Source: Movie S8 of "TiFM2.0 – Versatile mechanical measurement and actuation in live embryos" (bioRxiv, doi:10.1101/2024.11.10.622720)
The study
The authors build a tissue force microscope in which a soft cantilever probe, held by a motorised holder, is pressed against or inserted into live chicken and zebrafish embryos while its position is imaged.

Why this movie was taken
It tests a modified probe for thick tissues. A fluorescent DiI-Epoxy bead is glued to the back end of the cantilever so that the probe can be followed by its trailing label. Wild-type, dechorionated zebrafish embryos are held in agarose and imaged from the side in red fluorescence, with low background light to show the tissue. Three rows: fish medium only (top), animal pole at 50% epiboly (middle), dorsal trunk at about 15 somites (bottom). The bright half-disc in each row is taken to be the bead. The motor drives the holder linearly with the same programme in each row (20 V, 0.1 Hz ramp). Cyan lines are drawn-on position markers, not explained in the caption. The printed clock runs from 0.0 to 10.0 s over 161 frames (about 0.06 s apart). Scale bar 100 µm.

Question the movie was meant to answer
How does the labelled probe move in medium and against each tissue, and how does each tissue respond?

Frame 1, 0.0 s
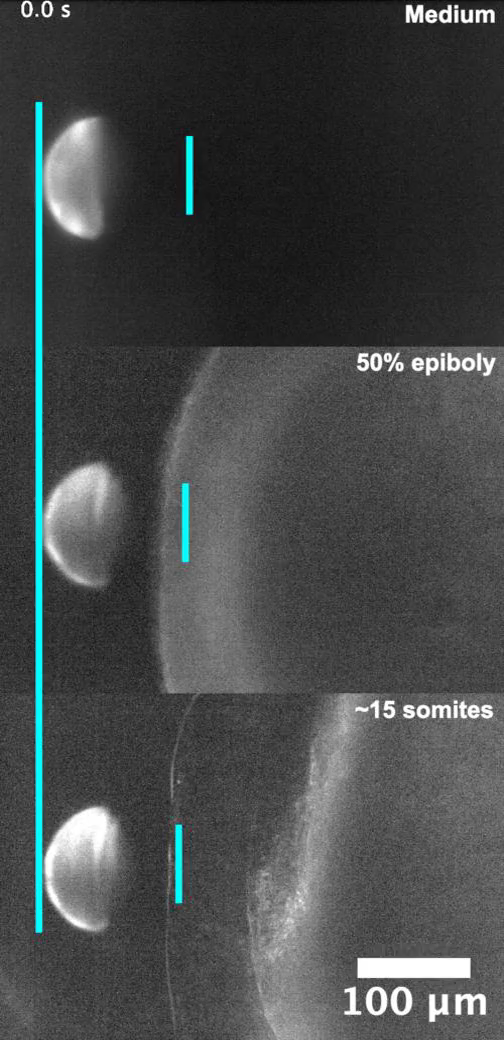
Two living tissues are about to be loaded by the same soft probe, with medium as the tissue-free control. The cantilever bends when tissue resists it, so with an identical holder ramp, any shortfall in bead travel relative to medium reports resisting force.

At 50% epiboly, the animal pole is a blastoderm cap: a thin epithelial enveloping layer over loosely packed deep cells, resting on the yolk syncytial layer and yolk. Here it is a smooth, convex band, roughly 80 µm thick, over a darker interior that is presumably yolk. By about 15 somites, the dorsal trunk is known to contain epidermis, neural tissue, notochord and somites, a more organised structure, although zebrafish paraxial mesoderm has little matrix between its cells (PMC9812792). In this row a thin outer line, probably the epidermal surface, though an agarose edge is possible, lies outside a brighter granular layer that may be the border with the yolk.

Neither tissue shows a local dimple, and the three beads share a starting position. Contact or residual load cannot be excluded because the unlabelled front of the probe is not visible. The short markers sit slightly less far ahead in the tissue rows, especially the trunk; if they mark endpoints, they anticipate greater resistance there, which later frames must test.

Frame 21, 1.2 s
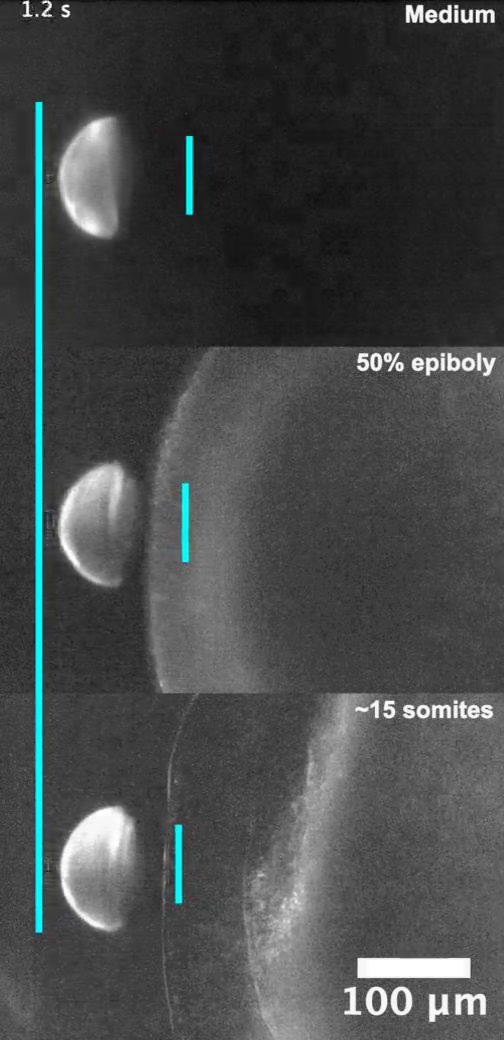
Neither tissue is yet resisting the probe measurably. The bead has advanced about 14 µm in all three rows, so any force from the embryos is too small to separate their probes from the medium control.

Both embryos meanwhile move toward the incoming bead, opposite to its travel. The shift starts at once, is fastest in the first half second and then slows. It is strongest facing the probe: the blastoderm moves 7-8 µm beside the bead but 4-6 µm toward its edges, and the trunk's outer line about 3 µm beside it but under 1 µm farther along, with the granular layer beneath moving 3-4 µm. Uniform stage drift would not produce this gradient. A decelerating, probe-centred shift looks more like viscoelastic recovery from an earlier push, which would fit a repeating ramp, though no earlier push is shown. In zebrafish presomitic mesoderm, stresses relax over about 1.6 and 25 s (PMC9812792), so recovery in seconds is plausible. A muscle twitch is unlikely, because the blastoderm, which has no muscle, moves too. Settling or rocking in the agarose could contribute.

Neither surface shows a dimple. Bead travel alone will therefore not give indentation; tissue movement must be included.

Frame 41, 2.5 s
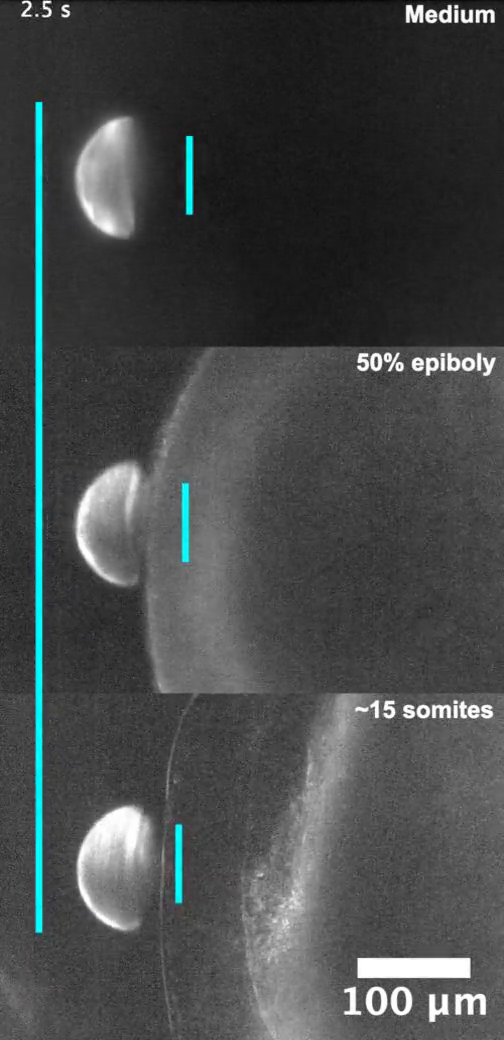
Both tissues are still bearing too little load to slow the probe. The bead moves another 15 µm or so in every row, about 29 µm in total, lagging medium by no more than about 1 µm.

The blastoderm is closest to contact: its enveloping-layer surface now meets the front of the bead's glow in projection, yet keeps its convex curve without a dimple. The probe may be just touching, or lie at a different depth; a soft blastoderm yielding by less than the image resolves would look the same. The trunk's outer line remains a few micrometres ahead and smoothly curved, and the granular layer beneath keeps its spacing, so no visible compression reaches the deeper tissue.

The embryos' movement toward the probe has slowed to about 1-2 µm in both rows while the bead keeps its pace. This weakens the idea that holder motion directly drags the embryos. The slowing fits the tail of a viscoelastic recovery, or settling in the agarose; steady stage drift would not slow.

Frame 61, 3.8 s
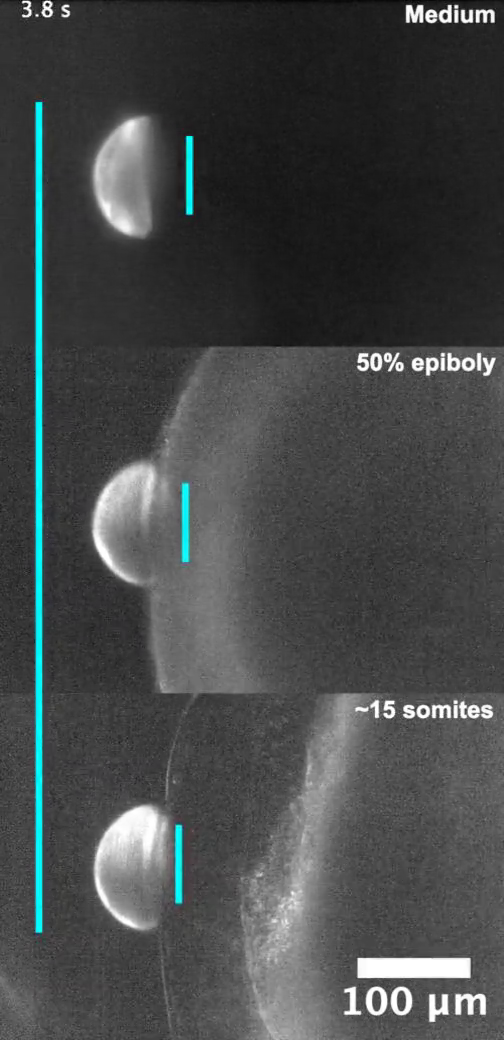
The blastoderm has begun to give way to the probe, while the trunk has not yet visibly responded. The bead advances another 15-16 µm in every row, about 45 µm in total, and any lag behind medium is no more than about 1 µm, close to what can be resolved here.

The bead's front now overlaps the outermost blastoderm. Its surface creeps toward the probe until about 2.8 s, then reverses and has backed off by roughly 3 µm beside the bead, less at the upper edge of the view. This turn is the first sign of loading, about when the glow overlaps the enveloping layer. Enveloping-layer cells and the loosely packed deep cells beneath yield with too little force to bend the probe measurably.

In the trunk, the bead's front has closed the gap to the outer line, which disappears into its glow, but the line and granular layer stay almost still and have not turned back. The probe may only just be touching, may pass at another depth, or may be making a shallow dent hidden by the glow.

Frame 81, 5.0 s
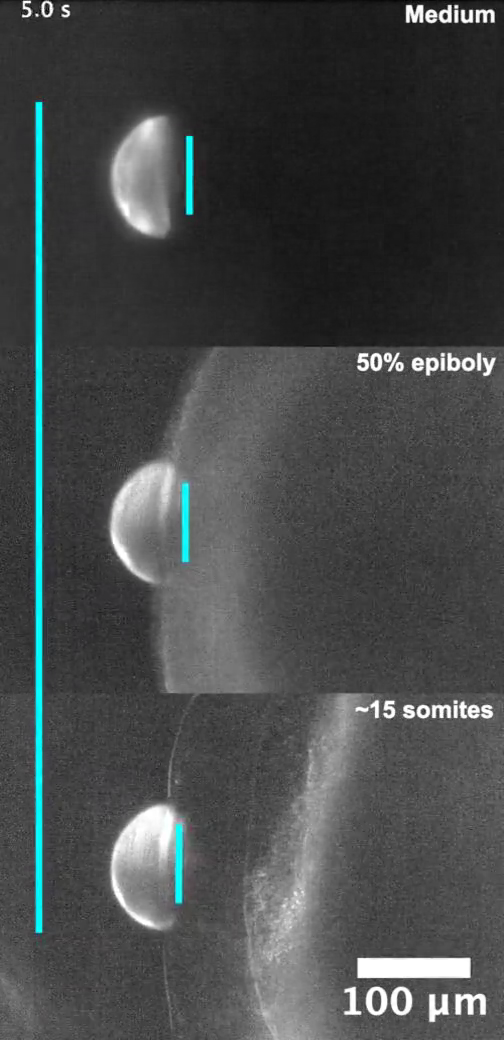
Both embryos are now carried along by the probe, and the trunk begins to bend it slightly. The bead advances about 16 µm in medium, to 61 µm in total, but only 14-15 µm at the trunk, whose lag reaches roughly 2-3 µm; the blastoderm's lag of 1-2 µm is barely resolvable.

The blastoderm's outer surface retreats about 6-8 µm beside the bead, continuing its reversal. Its inner border follows and its thickness is broadly kept, so the cap mostly translates, with its yolk or agarose support probably yielding. Bead travel still exceeds surface travel, leaving room for local denting under the glow, or for the probe overlapping it at another depth. The surface also becomes less sharp, so the embryo may be tilting or shifting in depth as it is loaded.

The trunk turns back only at about 4.2 s, more than a second after the blastoderm. Its outer line beside the bead and its granular layer both retreat about 2-3 µm, while the line farther away moves less than 1 µm. Load therefore seems to reach deep tissue from the start, centred on the probe, without visible compression in between; slight tilting could also contribute.

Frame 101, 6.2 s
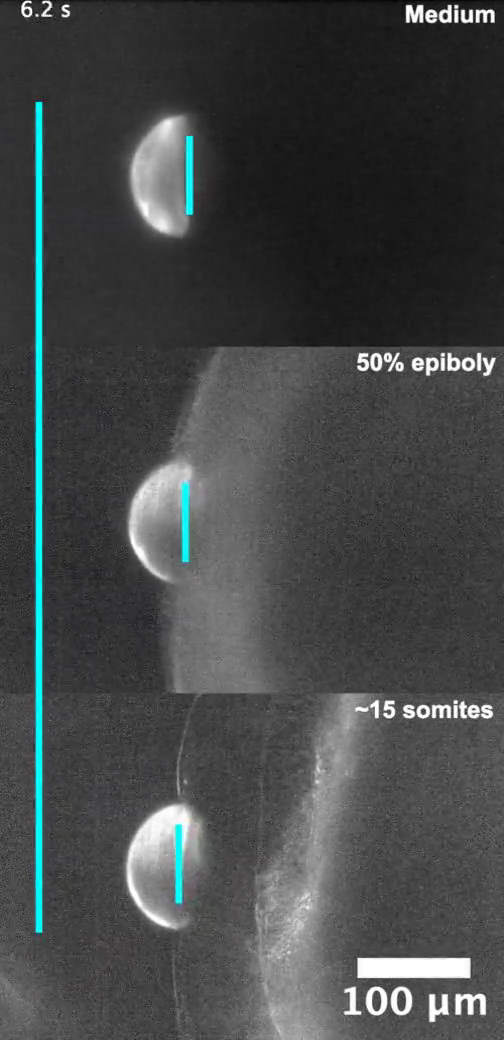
Both tissues now appear to resist the probe enough to bend it, the trunk more than the blastoderm. The bead advances about 17 µm in medium, 16 µm at the animal pole and only 14 µm at the trunk, leaving total lags of roughly 2-3 and 5 µm. The blastoderm's lag remains marginal; the trunk's is clear. This order matches the markers' staggering and would fit a more organised, solid-like trunk, although stiffness, contact area and support are not separated. Zebrafish paraxial mesoderm has little matrix between its cells (PMC9812792), so matrix need not be the cause.

Both embryos keep yielding steadily. The blastoderm surface retreats about 7-11 µm beside the bead and only slightly less farther away, with its thickness broadly kept, so translation still dominates.

In the trunk, the granular layer facing the bead moves roughly 10 µm, the outer line beside the bead about 8 µm and the line farther away about 5 µm. The push is therefore centred on the probe, which suggests shallow local bending, though tilting could contribute. The deep layer moves at least as far as the surface, so the tissue between is not visibly compressed. Some of the probe's advance may still go into indentation hidden by the glow.

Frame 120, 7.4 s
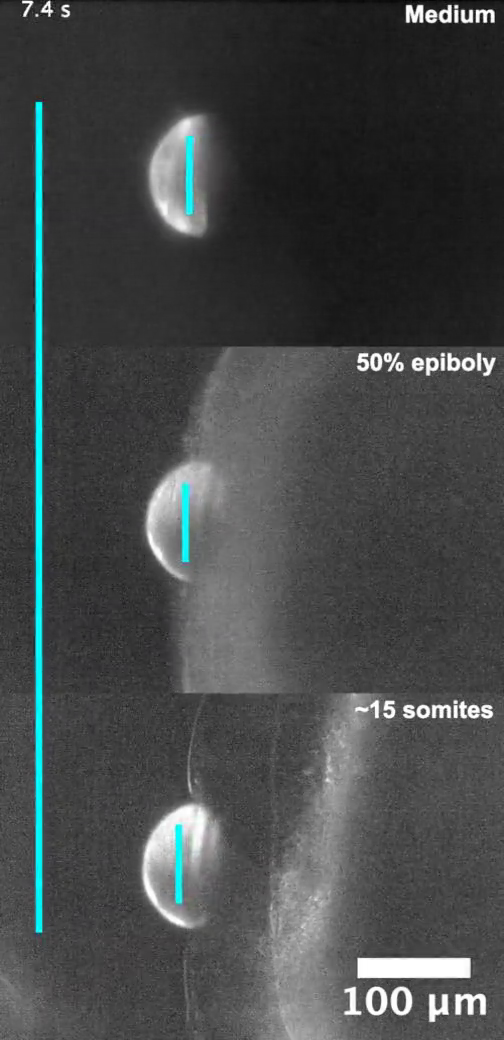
Both embryos now yield mainly by being pushed back, while resistance grows. The bead advances about 16-17 µm in medium, 15-16 µm at the animal pole and 14 µm at the trunk, so total lags are roughly 3-4 and 7-8 µm. The trunk still bends the probe more.

The blastoderm's surface retreats about 10-12 µm beside the bead but only 7-8 µm toward the edges of the view, so the cap is starting to flatten where it faces the probe. Its inner border retreats about as much, which gives no sign that its deep cells are being squeezed thinner.

In the trunk, the granular layer facing the bead retreats about 12 µm, nearly matching the bead, so most of this advance displaces the embryo, with agarose or yolk probably giving way. The outer line moves about 11 µm next to the bead and 7-8 µm farther away, and its end hooks slightly inward, which strengthens the case for shallow local bending. Yet the deep layer moves at least as far as the line, so the unseen probe front may be loading deeper tissue directly. A faint, straight interface has also become clearer between the line and the granular layer and moves with them, perhaps a tissue boundary tilted into focus.

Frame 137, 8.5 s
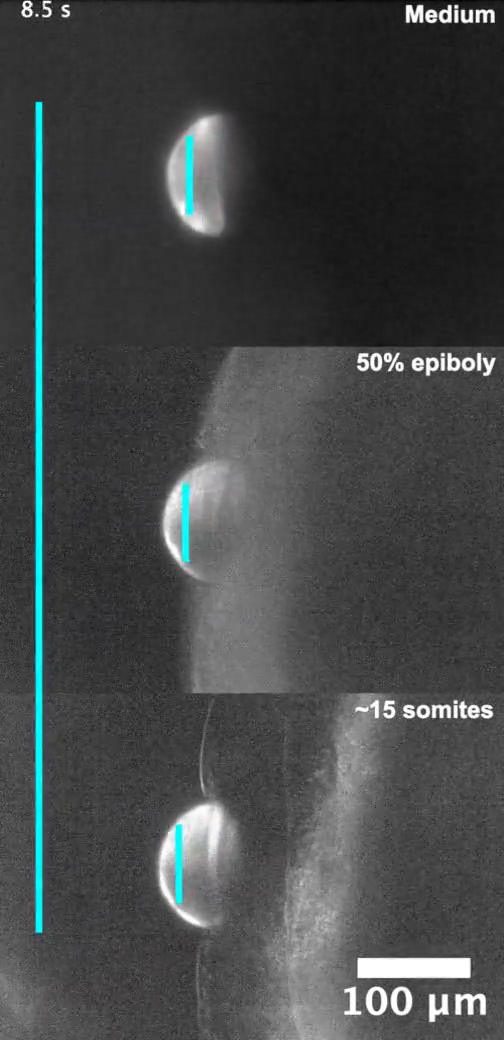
Both embryos keep giving way smoothly, with the trunk still resisting more. The bead advances about 16 µm in medium, 15 µm at the animal pole and 14-15 µm at the trunk, bringing total lags to roughly 4 and 9 µm. Neither probe jumps forward, so there is no sign of sudden puncture or slippage.

The blastoderm is now visibly flattened by the probe. Its surface retreats about 10-12 µm beside the bead but 7-9 µm toward the edges of the view, and the outline beside the bead, convex before, has become almost straight. The inner border also retreats about 10 µm opposite the bead, so epithelium and deep cells still move back together without clear thinning, probably as the yolk or agarose behind them yields. The surface is blurred, so fine denting is hard to judge.

In the trunk, the outer line retreats about 11-12 µm beside the bead and 9-10 µm farther away, while the granular layer moves 10-12 µm. The inward hook persists but barely deepens, so displacement of a wider region now dominates. That fits load spreading through connected tissue, though rotation of the embryo remains possible.

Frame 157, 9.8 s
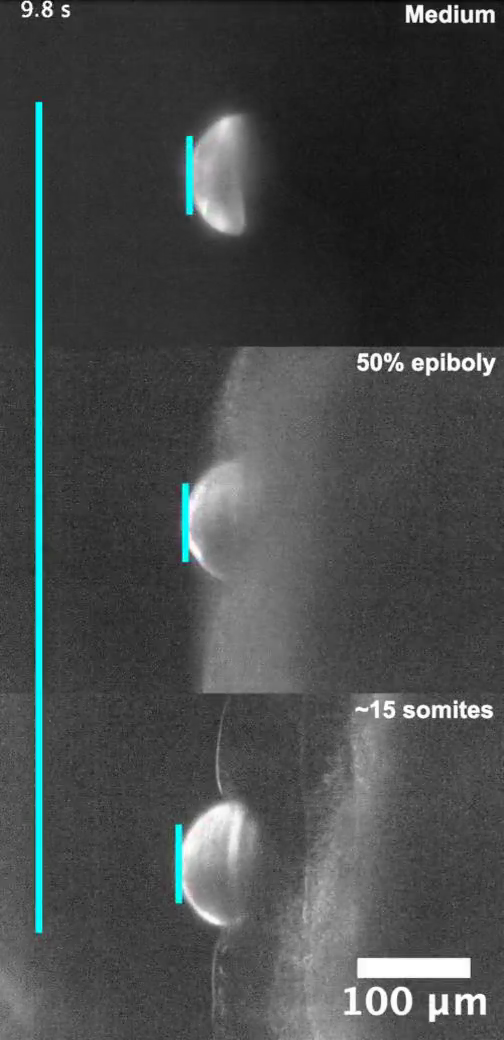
Both embryos are carried farther backward as the ramp nears its end, and the trunk still bends the probe more. Each bead's trailing edge has now essentially reached its short marker, supporting the idea that the long line marks the shared start and the short ones the endpoints. Total travel is about 129 µm in medium, 125 µm at the animal pole and 119 µm at the trunk, so the lags are roughly 4 and 10 µm. These report force through probe bending, not tissue stiffness alone.

The blastoderm's surface retreats about 12 µm or more beside the bead but 7-10 µm toward the edges of the view, and just beside the bead its outline now bends slightly inward. The probe has thus made a broad, shallow dent, added to displacement of the whole cap. The inner border follows without visible thinning, so the epithelium and deep cells deform as one sheet.

In the trunk, the outer line and granular layer both retreat about 12-15 µm, even away from the bead, against about 18 µm for the bead. The inward hook hardly deepens, supporting widespread displacement, probably because the agarose or yolk behind yields. Neither surface tears visibly and neither bead lurches, although the contact site remains hidden.

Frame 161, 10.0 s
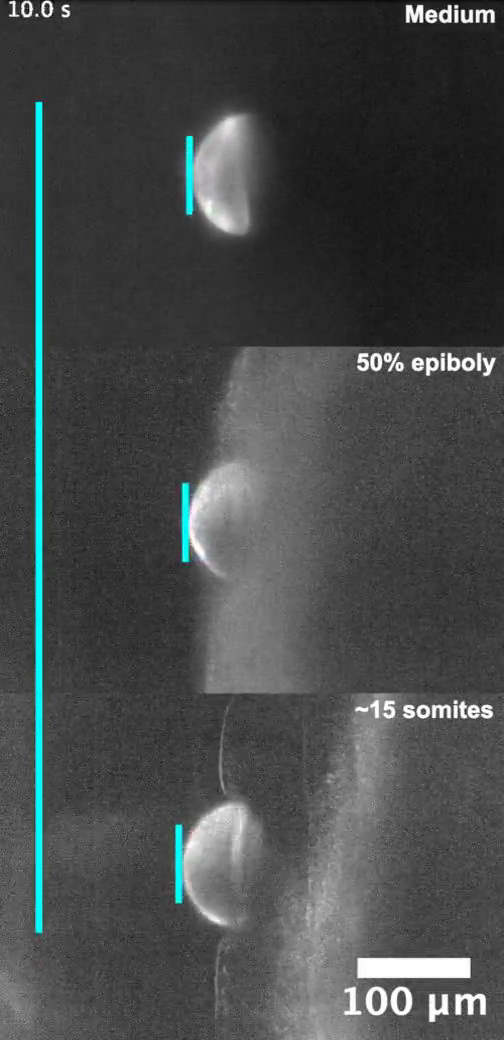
Both embryos are still being pushed back as the recording ends, with no new mechanical response. All three beads advance about 3 µm in this last quarter second, in keeping with their earlier speed, reaching about 133 µm in medium, 129 µm at the animal pole and 122 µm at the trunk. The lags behind medium stay near 4 µm for the blastoderm and 10 µm for the trunk, since so short a step adds too little to resolve.

The blastoderm surface retreats about 1-3 µm and the trunk's outer line 2-3 µm, close to the bead's own step. The cap stays flattened, with its shallow inward bend beside the bead, and the trunk line keeps its inward hook. Displacement of the whole embryo still appears to dominate over further denting. Neither tissue visibly tears or springs back.

The movie stops under load, so it does not show how far the tissues or their support recoil once the probe withdraws.

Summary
A soft cantilever bends when tissue resists it, so bead travel short of the medium control reports force on the probe. Until 2.5 s neither embryo slowed the probe, and both moved toward it, fastest at the start and most beside the bead. The blastoderm reversed at about 2.8-3 s, as the bead overlapped the enveloping layer in projection; the trunk reversed only at about 4.2 s. From 5.0 s both embryos were carried backward, and the trunk probe began to lag, clearly by 6.2 s, while the blastoderm probe lagged marginally. By 10.0 s the beads had travelled about 133 µm in medium, 129 µm at the animal pole and 122 µm at the trunk. The blastoderm kept its approximate thickness but flattened facing the probe from 7.4 s and ended with a broad, shallow dent, so its epithelium and deep cells appear to have deformed together over a support, probably yolk or agarose, that yielded. The trunk's outer line hooked inward beside the bead (7.4-10.0 s) while a wider region retreated, as expected if load spreads through connected tissue. Neither tissue tore visibly, and recording ended under load.

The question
The movie answers this partly. The bead moves smoothly in every row, nearly identically at 2.5 s, then falls behind medium by about 4 µm against the blastoderm and 10 µm against the trunk by the end. The trunk therefore bends its probe more, while the blastoderm's lag is small. Both tissues respond largely by being displaced, with shallow bending beside the probe in both. The glow and unlabelled probe front hide contact and indentation depth, and the blastoderm edge blurs from about 5 s, so the embryo may tilt or shift in depth. One run per row, with unknown contact area and yielding support, cannot give stiffness, and without unloading it cannot separate elastic from lasting deformation.

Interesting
1. The two embryos yield by similar amounts although the trunk resists more. From 6.2 to 10.0 s the surface beside the bead retreats about 37 µm of the bead's 53 µm in the blastoderm and about 39 of 50 µm in the trunk, with smaller retreats toward the edges of the view in both (23-29 and 32-36 µm). The larger trunk lag may reflect a stiffer tissue, a firmer support or more contact area; matrix between cells is an unlikely sole cause, since zebrafish paraxial mesoderm has little (PMC9812792). Moderate confidence in the similarity, low in the cause. Test: label membranes and the probe tip, image in three dimensions, and vary the agarose.

2. The trunk's granular layer moves at least as far as its outer line, and their spacing does not visibly shrink facing the bead. Intervening tissue may transmit load without compressing, or the probe may load deep tissue directly; rotation is possible, and a faint inner interface that becomes clearer from about 6.2 s would fit tilting. Low to moderate confidence. Test: track nuclei in labelled epidermis, notochord and somites.

3. Both embryos move toward the probe before clear contact, decelerating over about 3-4 s and most strongly beside the bead. This fits viscoelastic recovery from an earlier push, plausible if the 0.1 Hz ramp repeats every 10 s, better than uniform stage drift; contraction is unlikely because the blastoderm lacks muscle. Low to moderate confidence, as no earlier cycle is shown. Test: film several cycles from the first contact, with fiducial beads in the agarose and a long pause before the ramp.

